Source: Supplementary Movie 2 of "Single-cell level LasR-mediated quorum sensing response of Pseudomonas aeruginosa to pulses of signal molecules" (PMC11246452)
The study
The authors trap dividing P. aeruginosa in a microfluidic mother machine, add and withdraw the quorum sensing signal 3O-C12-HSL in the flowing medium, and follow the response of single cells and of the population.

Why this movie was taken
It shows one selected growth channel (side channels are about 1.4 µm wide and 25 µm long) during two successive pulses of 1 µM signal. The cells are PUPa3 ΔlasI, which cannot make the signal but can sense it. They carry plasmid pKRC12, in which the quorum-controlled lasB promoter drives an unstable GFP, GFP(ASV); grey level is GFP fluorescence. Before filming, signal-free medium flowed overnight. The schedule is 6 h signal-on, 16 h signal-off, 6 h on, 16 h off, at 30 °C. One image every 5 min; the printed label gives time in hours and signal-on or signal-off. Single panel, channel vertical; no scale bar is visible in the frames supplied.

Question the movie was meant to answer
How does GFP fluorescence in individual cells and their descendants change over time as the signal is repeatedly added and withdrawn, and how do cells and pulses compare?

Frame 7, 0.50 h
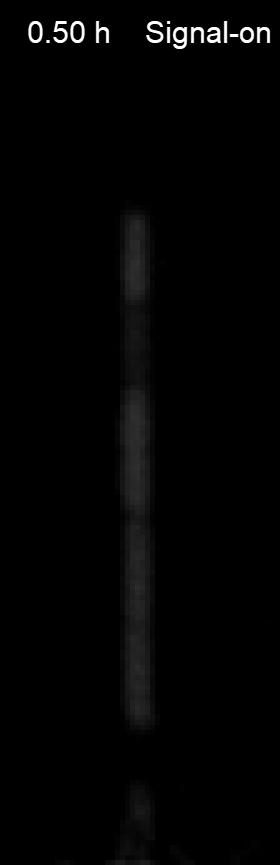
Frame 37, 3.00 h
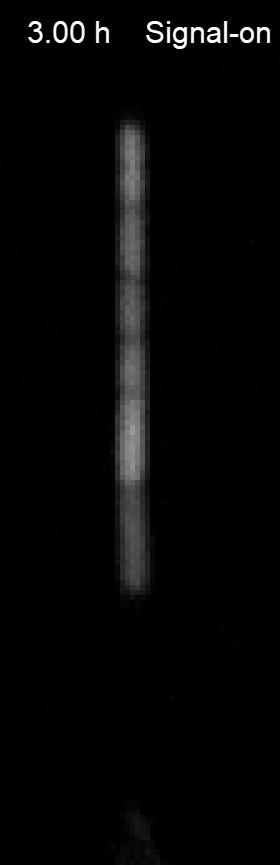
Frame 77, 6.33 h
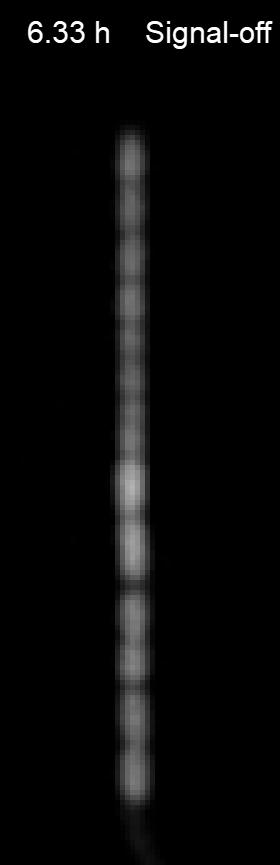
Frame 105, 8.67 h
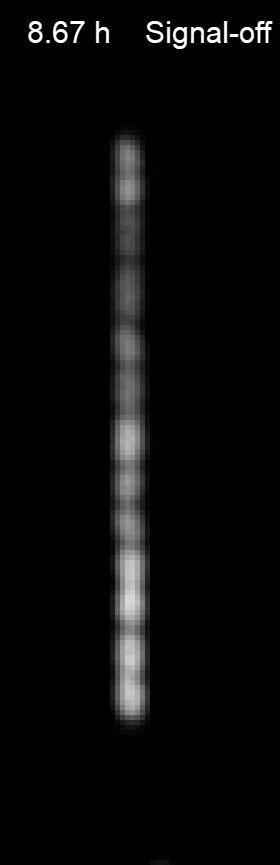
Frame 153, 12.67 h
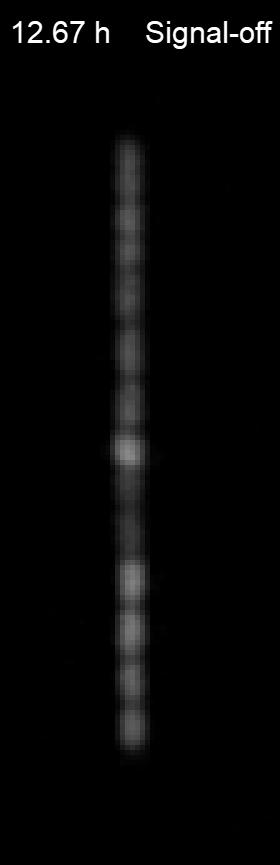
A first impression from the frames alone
Growing cells gain GFP for 2 to 4 hours after signal withdrawal. Seen: after the label changes to signal-off at about 6 h, the bright lineage keeps lengthening and dividing yet brightens until about 9.3-10.7 h, when one cell reaches the display maximum. Known: GFP(ASV) is unstable and growth dilutes it, so leftover protein alone cannot rise. Inference: lasB-driven synthesis continues strongly. These cells lie near the mouth, where washout should be at least as fast as deeper in, so simple retention deep in the channel does not explain them. Candidates are signal held in membranes or desorbing from the device, carry-over of a 1 uM dose far above the response threshold, or a second input such as RhlR. A delivery delay of about two hours, as at the second onset, would shorten the unexplained time but might not remove it.

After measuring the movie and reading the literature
Bacteria keep making reporter after signal withdrawal
After a strong chemical signal is withdrawn, six of nine followed Pseudomonas cell families in one channel grew brighter over the next three hours because they kept making a reporter protein, a delay that the source paper already plots and measures.

The cause of this effect cannot be settled here: nobody measured signal in the channel, there is no continuous-signal control, and RhlR was not tested by itself. What can be settled is whether the cells really gain reporter after withdrawal.

They do in the first pulse. If synthesis stopped, decay and division would dim every family. Instead, of nine cells that stayed in the channel from 6 to 9 h, eight gained total GFP and six gained more than 10% per unit length; one stayed flat and two dimmed. In the named bright family the upper half grew x1.95 yet gained x2.49 in fluorescence by 9.75 h, and the lower half grew x1.86 and gained x2.19 by 9.5 h; without synthesis the total should have dropped to about x0.67. Neighbours moving in opposite directions, steady width and little clipping exclude a common imaging change.

Other tests narrow the claim. In the second pulse all ten followed cells gained total GFP, but only three gained more than 10% per length, and the jump in channel brightness is mostly a one-frame imaging step of about 14-16%. The 10 nM channel dims after about 6 h, but its two innermost cells still gained x1.27 in total GFP until about 7 h while growing x1.70. Synthesis thus continues at both doses; slow growth at 1 uM helps it show as brightening.

The inference that synthesis continues is supported. The premise of an unstable GFP is not: its half-life here is about 6.3 h. The best explanation, inferred, is LasR activity outlasting the label through signal carry-over and slow release from DNA. A reduced version of the paper's model gives 2% rise without delay and 8-13% with a two-hour delay, short of the 18-28% measured. A late second onset favours delay; a prompt first onset and the early 10 nM flattening oppose a fixed one.

The source paper already holds the finding: decay lags of 4.8-5.3 h at 1 uM against 1.3 h at 10 nM, a statement that buildup often extends into the signal-off period, and plots of the second rise in averages, replicates and single lineages. It does not discuss that its model peaks near 7 h and misses the second rise. Whether withdrawal itself raises production rests on two related lineages and is unlikely on present evidence. Confirmed, narrow, and of low novelty.

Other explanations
1. Focus, lamp or display artefact. For: real steps occur at media changes (about -7% at frame 79; +14-16% at frame 339), and the second explains much of the apparent second-pulse rise. Against for the first pulse: neighbouring lineages move in opposite directions, rise is gradual. 0.03 for pulse 1.
2. GFP maturation. Fitted rate 7.7/h; instant promoter shut-off gives peak at 6.02 h and no rise. 0.03.
3. Delivery delay alone. For: late second onset. Against: prompt first onset, early 10 nM flattening. 0.2; likely contributes.
4. Growth state or fresh medium at the switch. For: lineage elongation 0.11-0.13/h before, 0.18/h after. Against: published elongation rate is flat from 6 to 10 h; solvent matched. No unswitched control. 0.15.
5. RhlR input. Las and Rhl are reported uncoupled in PUPa3; the blind control is a double mutant and does not isolate RhlR. Untested. 0.05.
6. Desorption from PDMS or membranes. Untested; counted within carry-over.
Rivals overlap, so these do not sum to one.

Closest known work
PMC11246452 (source, opened) is the nearest: same experiment, rise plotted and lag tabulated. Left over: the upward turn is not discussed and production per length per lineage is not given.
PMC3742191 (opened): LasR-lasB-gfp(ASV) induction kinetics in E. coli; no washout; cites about 20 min survival of ligand-free active LasR, which argues against long persistence.
PMC7059128 (opened): naringenin displaces bound signal poorly from LasR; competitor added in batch, not washout.
PMC11257393 (opened): theory of carry-over after signal removal; the passages read predict slow decrease, not a rise.
PMC3460771 (title and abstract opening only): MexAB-OprM exports 3-oxo-acyl-HSLs; a lead only.

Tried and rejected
Channel-mean rise as evidence for the second pulse: rejected, because a one-frame step across all zones carries most of it. Brightness at 10 nM as proof that synthesis stops: rejected, because total GFP still rose x1.27 while growth diluted it. Tracks of mouth cells after they left, and 10 nM tracks after about frame 100, are unreliable and not used. Automatic label detection missed visible label changes, so labels were read by eye. Whole-channel totals rejected because cells leave. Searches for PDMS absorption, cell partition and withdrawal kinetics found no direct test beyond the source. The reduced model uses growth read off Fig S7a and omits the LasR steps; indicative only.

